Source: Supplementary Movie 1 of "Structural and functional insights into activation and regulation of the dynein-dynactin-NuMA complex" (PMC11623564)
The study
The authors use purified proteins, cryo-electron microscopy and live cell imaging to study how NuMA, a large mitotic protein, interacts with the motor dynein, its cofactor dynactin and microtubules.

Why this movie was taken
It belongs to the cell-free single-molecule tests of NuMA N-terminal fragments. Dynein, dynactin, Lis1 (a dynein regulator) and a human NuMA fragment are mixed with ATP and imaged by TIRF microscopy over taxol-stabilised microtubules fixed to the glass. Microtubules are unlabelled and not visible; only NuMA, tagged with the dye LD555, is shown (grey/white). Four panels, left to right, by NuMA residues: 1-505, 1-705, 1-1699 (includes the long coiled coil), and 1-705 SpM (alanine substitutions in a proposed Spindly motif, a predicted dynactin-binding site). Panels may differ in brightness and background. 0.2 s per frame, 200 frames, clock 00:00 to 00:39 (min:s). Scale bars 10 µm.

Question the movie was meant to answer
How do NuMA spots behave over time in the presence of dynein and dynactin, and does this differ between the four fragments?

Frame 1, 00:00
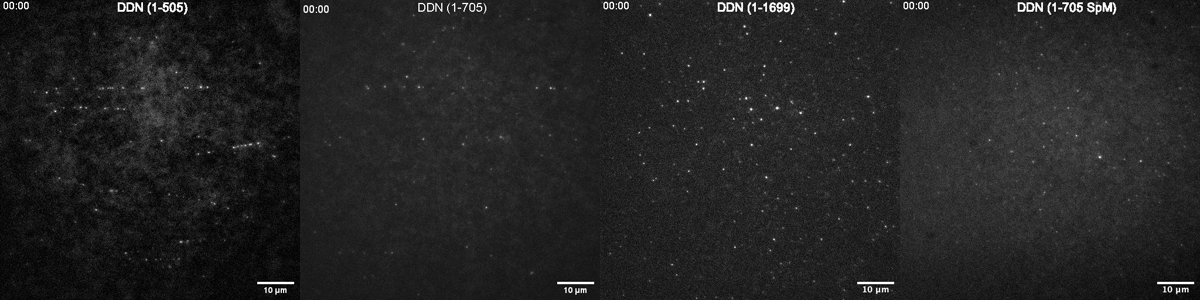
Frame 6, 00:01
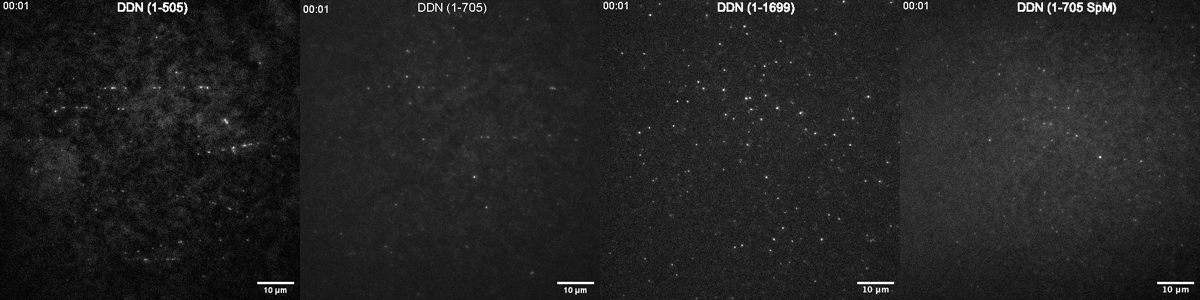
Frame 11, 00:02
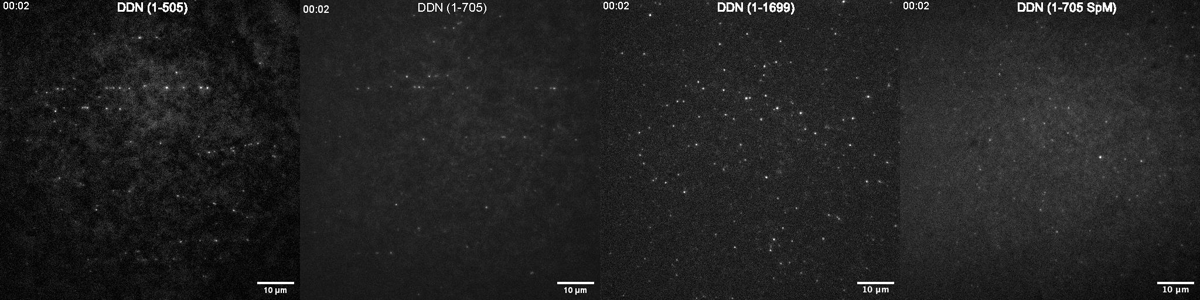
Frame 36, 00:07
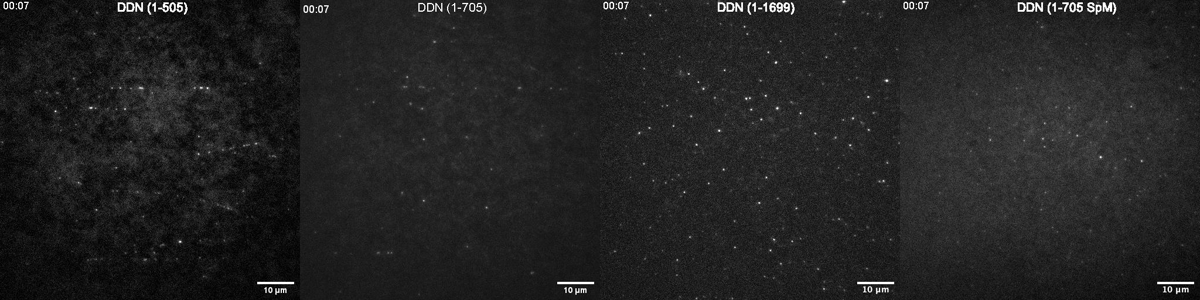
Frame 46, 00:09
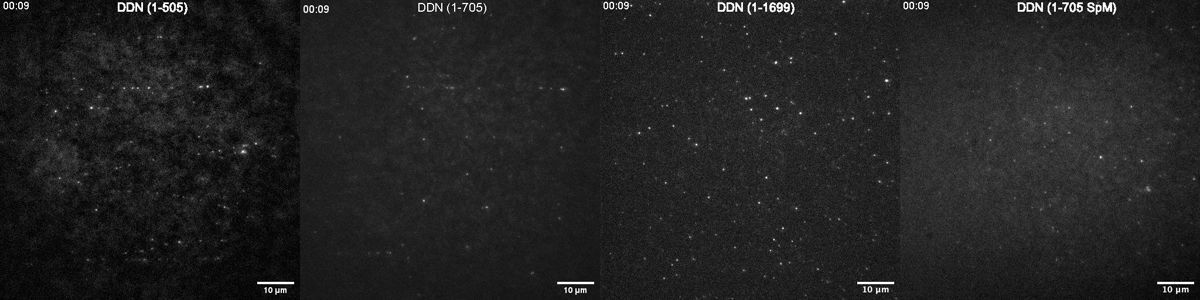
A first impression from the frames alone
Sustained runs near 3.4-4 µm/s are unusually fast for mammalian dynein. Seen: even, one-way runs of 20 µm or more at about 4 µm/s (1-505) and about 24 µm at 3.4 µm/s (1-705). Known: another study gives about 1.9 µm/s for a NuMA N-terminal fragment at 30 °C (PMC11812572), and two-dynein complexes move faster than one-dynein complexes (PMC6056235). Inference: a highly active state, two-dynein complexes, higher temperature, or an error in the clock or scale bar. The long even tracks make diffusion unlikely.

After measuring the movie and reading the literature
Fast NuMA runs are real; clock is uncertain
Some NuMA-dynein complexes in this movie really do glide 10-25 µm at an apparent 3-4.4 µm/s, but the paper's own speed plot already has a thin tail that fast, and because the true frame interval cannot be verified the movie does not show an unusual motor state.

What cannot be tested comes first: frame timestamps, chamber temperature and dynein number per complex are not available, so neither the absolute speed nor its cause can be settled.

What is seen is clear. NuMA's N-terminal fragments switch on dynein, and some complexes look too fast. At the printed calibration 14 of 73 runs longer than 3 µm in 1-505 and 23 of 48 in 1-705 exceed 3 µm/s. One 1-705 spot covers 23.8 µm at 3.30 µm/s; others reach 3.9-4.4 over 11-13 µm. 1-505 reaches 3.5-3.7 over 18-19 µm, so '20 µm at 4 µm/s' is overstated. An unselected scan finds 81, 65, 29 and 3 runs in 1-505, 1-705, 1-1699 and SpM, against 2, 1, 0 and 0 in shuffled frames. Few SpM runs fits the need for the Spindly motif.

Such speeds are already in print. Fig. 1f plots runs to about 3.7 and 4.25 µm/s, around means of 1.15 and 1.35. Only the frequency differs here.

Timing could explain that. Length is sound: the panel matches the camera field. Methods give exposure, not interval. Fig. 4g implies about 0.4 s per frame. Movie 2 at its stamped clock reaches 6.4 µm/s where the authors plot at most about 3.3, and its blur fills a third of each step, though a cruder estimate gave 0.64. At 0.4 s the main movie's runs longer than 2 µm average 1.03 and 1.30 µm/s.

Three results go against this. In the main movie blur fills the whole step (1.01 in 1-705; 1.24 in 1-505, which shows unmodelled broadening), as continuous 0.2 s exposure would give. At 0.4 s the fastest run is 2.3 µm/s, below the plotted maxima. And halving does not reconcile 1-1699. I put the main clock at about 55% correct, inferred.

If it is correct, warmth and field selection may contribute. The nearest independent study averages 1.9 µm/s at 30 °C. Two dyneins are likely structurally, but the cited gain is only 0.40 to 0.63 µm/s.

A side observation deserves a check: 13 of 29 detected 1-1699 runs exceed 3 µm/s, beyond a plotted maximum near 1.55. These tracks were not inspected singly, slow runs were filtered out, and it is one field. The runs are real; a special motor state is not shown.

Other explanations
1. Scale-bar error: about 3%; bar matches the camera field.
2. Diffusion, flow, drift or loose aggregates: about 2%; runs follow curved microtubules beside stationary spots, and opposite directions occur in one panel. One row (705_c) has runs in both directions, most simply overlapping microtubules, not tested.
3. Two dyneins per complex: plausible structurally, but the reported effect is about 0.40 to 0.63 µm/s, too small and too slow alone. Untested: only NuMA is visible.
4. Warm chamber: about 25% as contributor. NuMA N-term averages 1.9 µm/s at 30 °C and about three-fold less at 18 °C. For: speeds here exceed room-temperature norms. Against: no motility temperature found in passages read. Untested.
5. Selection of field and of long runs: partly responsible. Relaxing the filter from 3 to 1 µm moves 1-505 from 2.30 to 1.68 and 1-705 from 2.83 to 2.32, still above plotted means.
6. Distinct hyperactive state: about 5%; nothing specific for it.

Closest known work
Nearest: the source PMC11623564 (opened), same fragments, fast tail to about 4.25 µm/s plotted. Nearest independent: PMC11812572 (opened, passages), NuMA N-term with dynein, dynactin and Lis1, average 1.9 µm/s at 30 °C, same as BicD2; differs in stated temperature and lower mean.
PMC6056235 (opened): two dyneins faster than one with BicD, 0.63 vs 0.40 µm/s.
PMC13016606 (opened): about 1.2 µm/s in living cells.
PMC10632352 (opened): BICDR1 with Lis1 and Nde1, no usable absolute speed in passages read.
The two-dynein cryo-EM paper was searched for and not found.
Left as new: only the mismatch between movie and plot, which may be a timing matter, not biology.

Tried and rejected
Scale-bar error; duplicate or spliced frames; noise linking (shuffled scan 0-2 runs, a check, but up to 14 with the looser tracker). First blur test, not re-centred: main movie 1.26, Movie 2 0.64; repeated with re-centring and simulation. Simulated duty 1.0 returns 0.97-1.00, so the 1-505 value of 1.24 shows unmodelled broadening. Matching the Fig. 4g 3StoD kymograph to Movie 2 failed, so figure and movie need not be the same recording. No published version with revised timing found.

